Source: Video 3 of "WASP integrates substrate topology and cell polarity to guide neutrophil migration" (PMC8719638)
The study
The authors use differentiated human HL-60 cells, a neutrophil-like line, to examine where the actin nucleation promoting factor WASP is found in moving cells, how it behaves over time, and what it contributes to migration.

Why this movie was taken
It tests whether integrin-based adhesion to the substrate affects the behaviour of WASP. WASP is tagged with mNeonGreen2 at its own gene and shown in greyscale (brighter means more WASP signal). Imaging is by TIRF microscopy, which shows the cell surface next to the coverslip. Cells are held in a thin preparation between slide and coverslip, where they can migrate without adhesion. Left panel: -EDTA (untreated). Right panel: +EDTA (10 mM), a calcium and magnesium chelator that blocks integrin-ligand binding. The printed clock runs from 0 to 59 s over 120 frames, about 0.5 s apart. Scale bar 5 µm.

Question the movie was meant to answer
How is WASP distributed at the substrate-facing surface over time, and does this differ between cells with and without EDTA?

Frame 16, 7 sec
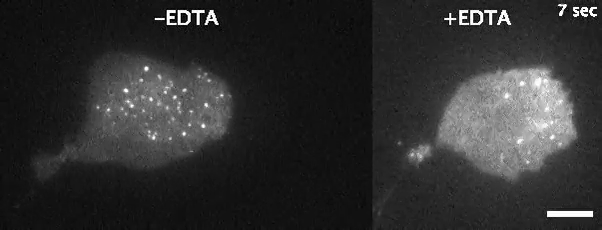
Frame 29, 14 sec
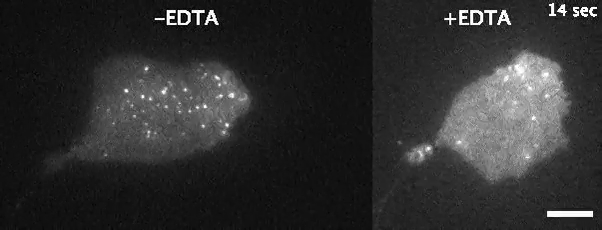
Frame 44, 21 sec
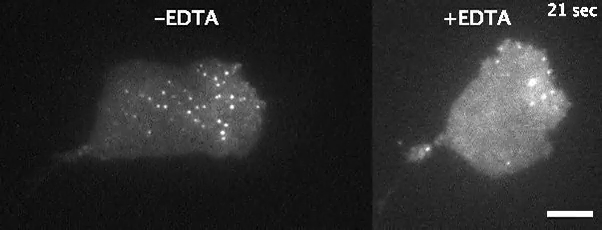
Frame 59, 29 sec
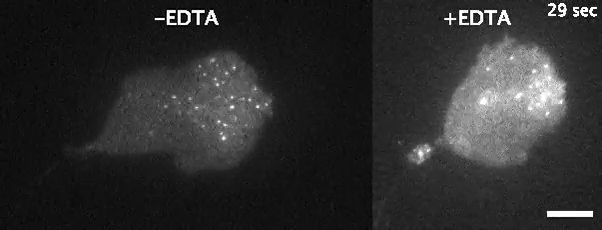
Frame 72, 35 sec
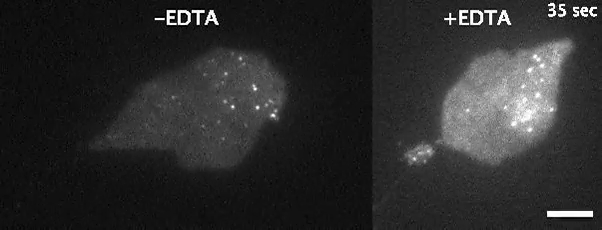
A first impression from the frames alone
Hazy WASP patches recur roughly every 7 s at changing places. Seen in frames: local hazy or clumped brightening appears near 6, 14-15, 21-22, 27-29, 35-37, 44-45, 50-51 s and, more weakly, 57 s. By eye the spacing is about 6-8 s. Between bursts the body mostly shows isolated puncta. From 21 to 45 s successive patches appear progressively closer to the rear along one side, although the 50 s patch is on the opposite flank. The notes describe individual patches but no rhythm. Established knowledge: Cdc42 and actin regulators can behave as excitable or oscillating systems in other cells. Inference: WASP recruitment may be excitable and persist without adhesion. There are only about eight events in one cell.

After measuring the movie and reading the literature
Hazy WASP bursts recur; ~7.6-s rhythm unproven
In one neutrophil-like cell treated with a chemical that blocks integrin grip, the actin regulator WASP flashed in broad hazy patches lasting about 3-5 seconds, often in a new place; six strong flashes fell roughly 7-8 seconds apart, but one minute of one cell is too short to prove a rhythm and the cause was not tested.

What cannot be tested here comes first. No membrane marker, Cdc42 sensor or second EDTA cell exists in these files, so cause, excitability and generality are open. My attempt to separate recruitment from membrane approach failed because its two controls looked alike.

What is seen: WASP in the one EDTA-treated cell forms compact puncta, which the authors studied, and also flares as soft haze several micrometres across. Of the first reader's eight times, six are strong haze peaks (6.4, 13.9, 22.3, 28.8, 35.7, 44.6 s; 1.5-1.7 times the cell median), one near 50 s is weaker, and the 57-s event is negligible. Bursts last 3-5 s locally and peak 1.5-3.8 um inside the edge. They look diffuse in the frames. Background is flat.

The rhythm is suggestive only. Five intervals average 7.6 s with CV 0.13, and 35 of 36 overlapping test combinations call this more regular than red noise (p 0.004-0.035). Against it, autocorrelation is significant in only 2 of 12 settings, regularity is not significant for haze left unnormalised (p=0.069) or for patch area (p=0.26), and the spacing fails after 45 s. Synthetic rhythmic traces often missed significance too, so power is low. Burst sites step rearward along one flank over 14-45 s, then jump.

EDTA is probably not needed for haze itself: the one Video 6 cell shows a sharp diffuse burst near 20-22 s. Neither that cell nor the untreated panel has a 7-s beat. With one cell each, no EDTA effect can be claimed.

I favour transient WASP recruitment by front-type signalling as this loosely held cell reorients, at about 0.5. The Cdc42 link is borrowed from the paper's average gradient and puncta data, not measured here. Two results count against a driving role: edge motion slightly precedes haze, at borderline strength, and puncta number does not follow haze. The main rival, about 0.35, is the cell rocking toward the coverslip; dark sectors opposite bright ones fit it. A membrane dye would decide.

The EDTA panels, Fig 1E,F, and the text report only puncta flow and early extinction. WASP waves with SCAR in HL-60 and rhythmic Cdc42/N-WASP waves in other immune cells are known. What remains new is a description of shifting hazy bursts in one EDTA-treated cell; its rhythm is a lead for longer, multi-cell recordings.

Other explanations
1) Local changes of membrane-coverslip distance in TIRF: a loose cell rocking or ruffling. FOR: dark sectors face bright ones at about 20-35 and 47-53 s; edge motion slightly precedes haze; whole-cell median drifts on ~12 s, as contact changes might give. AGAINST: clumpy texture and an otherwise flat body, judged by eye only. Puncta-scaling test: data slope 0.54, multiplicative control 0.59, additive control 0.52, so it decides nothing. About 0.35. 
2) A true excitable or oscillatory WASP-Cdc42 module with a ~7.6-s clock (a sub-case of the best reading). FOR: interval regularity. AGAINST: 10 of 12 autocorrelation settings not significant, failure after 45 s, absent in the untreated panel and V6. About 0.12. 
3) Red-noise fluctuations read as rhythm: about 0.5 for the rhythm alone. 
4) Puncta crowding only: against, haze survives puncta removal and puncta count does not follow it; about 0.1. 
5) Illumination, compression or display artefact: against, flat background and no matching flash in the other panel; about 0.03.

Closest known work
Nearest: PMC5461030 (opened by passages): TagRFP-WASP in HL-60 by TIRF moves with Hem-1/SCAR in anterograde arcs at the leading edge. Same protein, cell and method; differs in fibronectin-adherent cells, linear arcs rather than hazy patches, no period in the passages read, no EDTA. 
PMC5762918 (opened by passages): stimulated immune cells with rhythmic ventral waves of Cdc42, N-WASP and F-BAR proteins; differs in homologue, cell, stimulus and ~1 um/s waves. 
PMC10332813 (opened by passages): review, neutrophil Hem-1 waves show signatures of excitability (Weiner 2007 itself not opened). 
PMC9092214 (opened by passages): actin waves in HL-60, 2 s frames, no WASP. 
PMC11378572, PMC12380181 (abstracts only): Cdc42/formin waves in mast cells; wave review. 
LEFT AS NEW: diffuse 3-5 s WASP patches at shifting sites in one EDTA-treated cell, with near-regular spacing over six events. My searches found no report of this, within a limited open-access title/abstract search.

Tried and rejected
Brightness, background and spliced-frame checks: do not explain bursts. Puncta amplitude versus local haze: uninformative, controls indistinguishable. Puncta number following haze: not found; r=0.12 at zero lag, largest -0.28; detector noisy. Haze driving later edge advance: not supported; edge motion comes first, borderline. Autocorrelation as proof of rhythm: significant in 2 of 12 settings. Area- and unnormalised-haze regularity: p=0.26 and 0.069. A check failed on syntax and was rerun as a check. V6 segmentation clips the tail and meets tracking circles, so its numbers are approximate.

